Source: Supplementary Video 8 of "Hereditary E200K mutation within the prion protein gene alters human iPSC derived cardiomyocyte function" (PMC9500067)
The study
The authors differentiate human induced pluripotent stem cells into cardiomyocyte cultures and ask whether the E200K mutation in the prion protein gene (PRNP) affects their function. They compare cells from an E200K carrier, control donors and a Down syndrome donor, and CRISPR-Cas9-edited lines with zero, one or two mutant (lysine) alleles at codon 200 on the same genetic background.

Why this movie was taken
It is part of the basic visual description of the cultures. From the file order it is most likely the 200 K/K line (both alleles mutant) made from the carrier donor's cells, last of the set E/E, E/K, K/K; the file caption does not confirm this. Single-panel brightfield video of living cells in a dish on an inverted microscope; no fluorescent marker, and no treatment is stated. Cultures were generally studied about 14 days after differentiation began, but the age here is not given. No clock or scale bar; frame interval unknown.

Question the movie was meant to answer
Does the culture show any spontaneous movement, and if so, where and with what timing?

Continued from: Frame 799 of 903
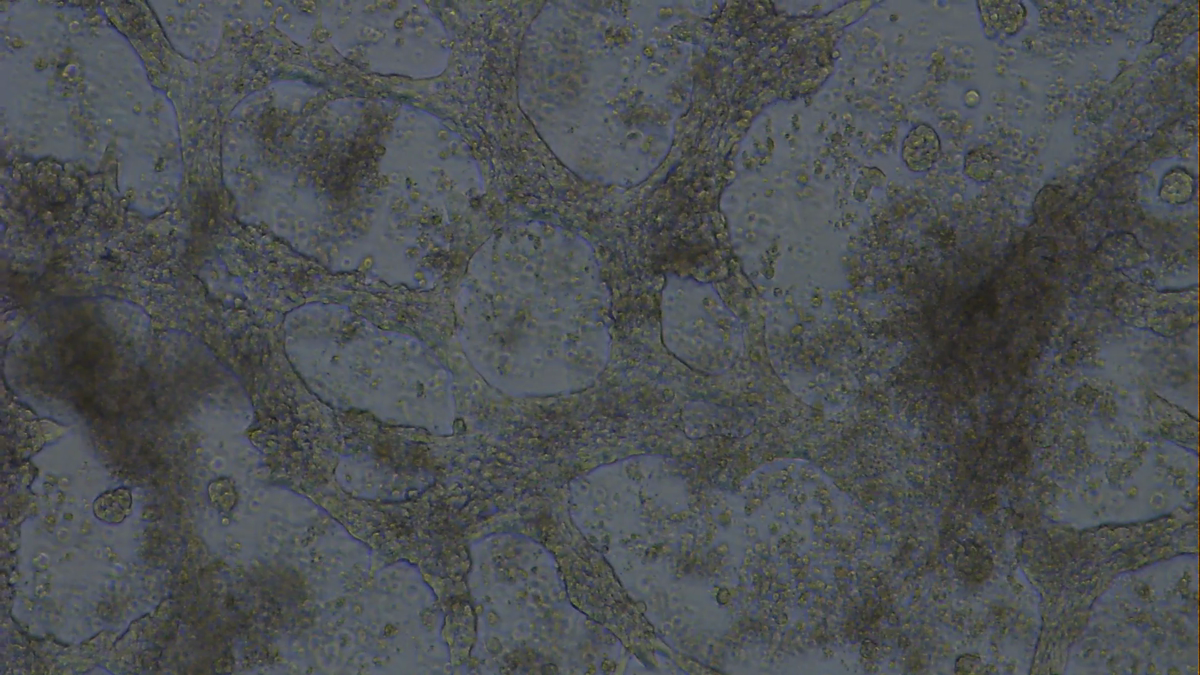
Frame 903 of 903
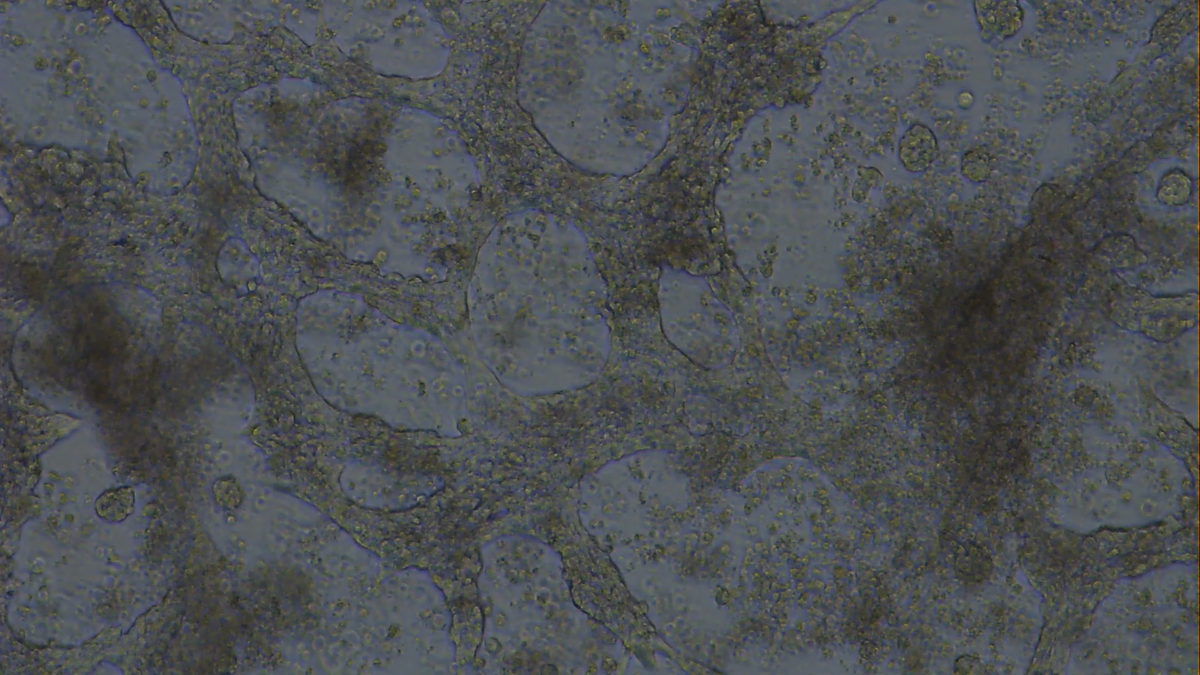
The left and central cardiomyocytes are still beating spontaneously at the end of the recording. The left cords leave their inward limit near frame 868, swing outward to about frame 884, then return and reach their inward limit again near frame 900, having just begun to leave it by frame 903. That cycle lasts about 32 frames, and this is the fourth inward limit after the one near 776, so the period remains about 31 frames.

The small space among the cords stays open through most of the outward swing, narrows to a slit around frames 884–888 and reopens on the return, so the regional sequence is preserved. Because the outward stroke is about as quick as the inward one, my early labels of inward contraction and outward recoil are not secure: myocytes on both sides may pull in turn, or one stroke may be elastic return.

The forked cord at the far lower corner contracts near frame 806, then rests for about 70 frames until near 876, its longest pause, while the left cords miss nothing. Cords remain attached everywhere. The culture therefore ends with a regular rhythm on the left and an irregular one at the far corner, probably from separate sources. Beats per minute, and any effect of E200K, cannot be read from this movie alone.

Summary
The iPSC-derived culture forms an anchored network of multicellular cords that beats spontaneously, but not as one unit. The left, central and upper central cords share a steady beat, while the forked cord at the far lower corner keeps a slower and later irregular one. Probably separate groups of immature cardiomyocytes depolarize on their own (iPSC-derived cardiomyocytes lack enough of the IK1 current that holds resting cells quiet, PMC6990378), calcium release drives actin–myosin shortening, and gap junctions and tissue tension carry each beat through its own part of the network.

The left cords reach an inward limit near frame 8, swing outward until frame 24 and turn inward again. They do this 30 times, every 31 frames (intervals 29–32), with no skipped or extra beat. The central cords follow about five to seven frames later. The upper central cord also moves once per beat, but its travel repeats in a three-beat pattern. The far lower corner contracts 21 times: every 38 frames until about frame 442, then at intervals of 37 to 70 frames. Tissue at the far edge moves after only some of these contractions. From frame 1 to 903 the whole field also shifts slowly and evenly, loose debris included, which is probably dish drift. The cords keep their layout and attachments.

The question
Yes: the culture moves spontaneously, in at least two regions with different timing. The left cords, the central cords and the blurred mass attached on the left move most, all with a 31-frame period. Frames 1–31 show the first beat and frames 462–477 the regional lag. The far lower corner moves about a fifth as far on its own timing, seen around frame 24 and in its pauses around frames 457–493 and 830–874. The far blurred mass between them barely moves. Cords along the lower border near the middle show mixed timing that I cannot resolve.

The movie answers location and regularity clearly, but timing only partly. Without a frame interval, beats per minute are unknown. Motion cannot show which cells contract and which are dragged. Contractile cardiomyocytes are the likely source, but no marker identifies them, and one field cannot reveal an effect of E200K.

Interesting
First, the far lower corner beats independently of the left cords, falling at all points of their cycle, although the network looks continuous. Non-myocytes, poor coupling or breaks probably block excitation between two pacemakers. I am confident of the two rhythms, not of the cause. In the two preceding videos of the paper the clearly moving tissue shares one period (about 38 and 36 frames), but one field each says nothing about genotype. Calcium imaging with local pacing, then troponin T and connexin 43 staining, would locate the block.

Second, the far lower corner loses its regularity after about frame 442, and the far edge usually responds about six frames after a corner beat but on only about half of them. Late pacemaker firing or conduction failure could explain both. Once, near frame 871, the edge moved first, so it may sometimes lead. Voltage imaging would tell missed firing from failed conduction.

Third, central tissue repeatedly lags the left cords, and the left cords make two similarly fast strokes per beat, one inward and one outward. Excitation may travel slowly along a fixed path with tissue on both sides pulling in turn, or compliant tissue may be dragged and recoil. The lag is clear, its cause a guess. Calcium imaging with a gap-junction blocker, then a myosin inhibitor such as blebbistatin, in a wider field would separate these.

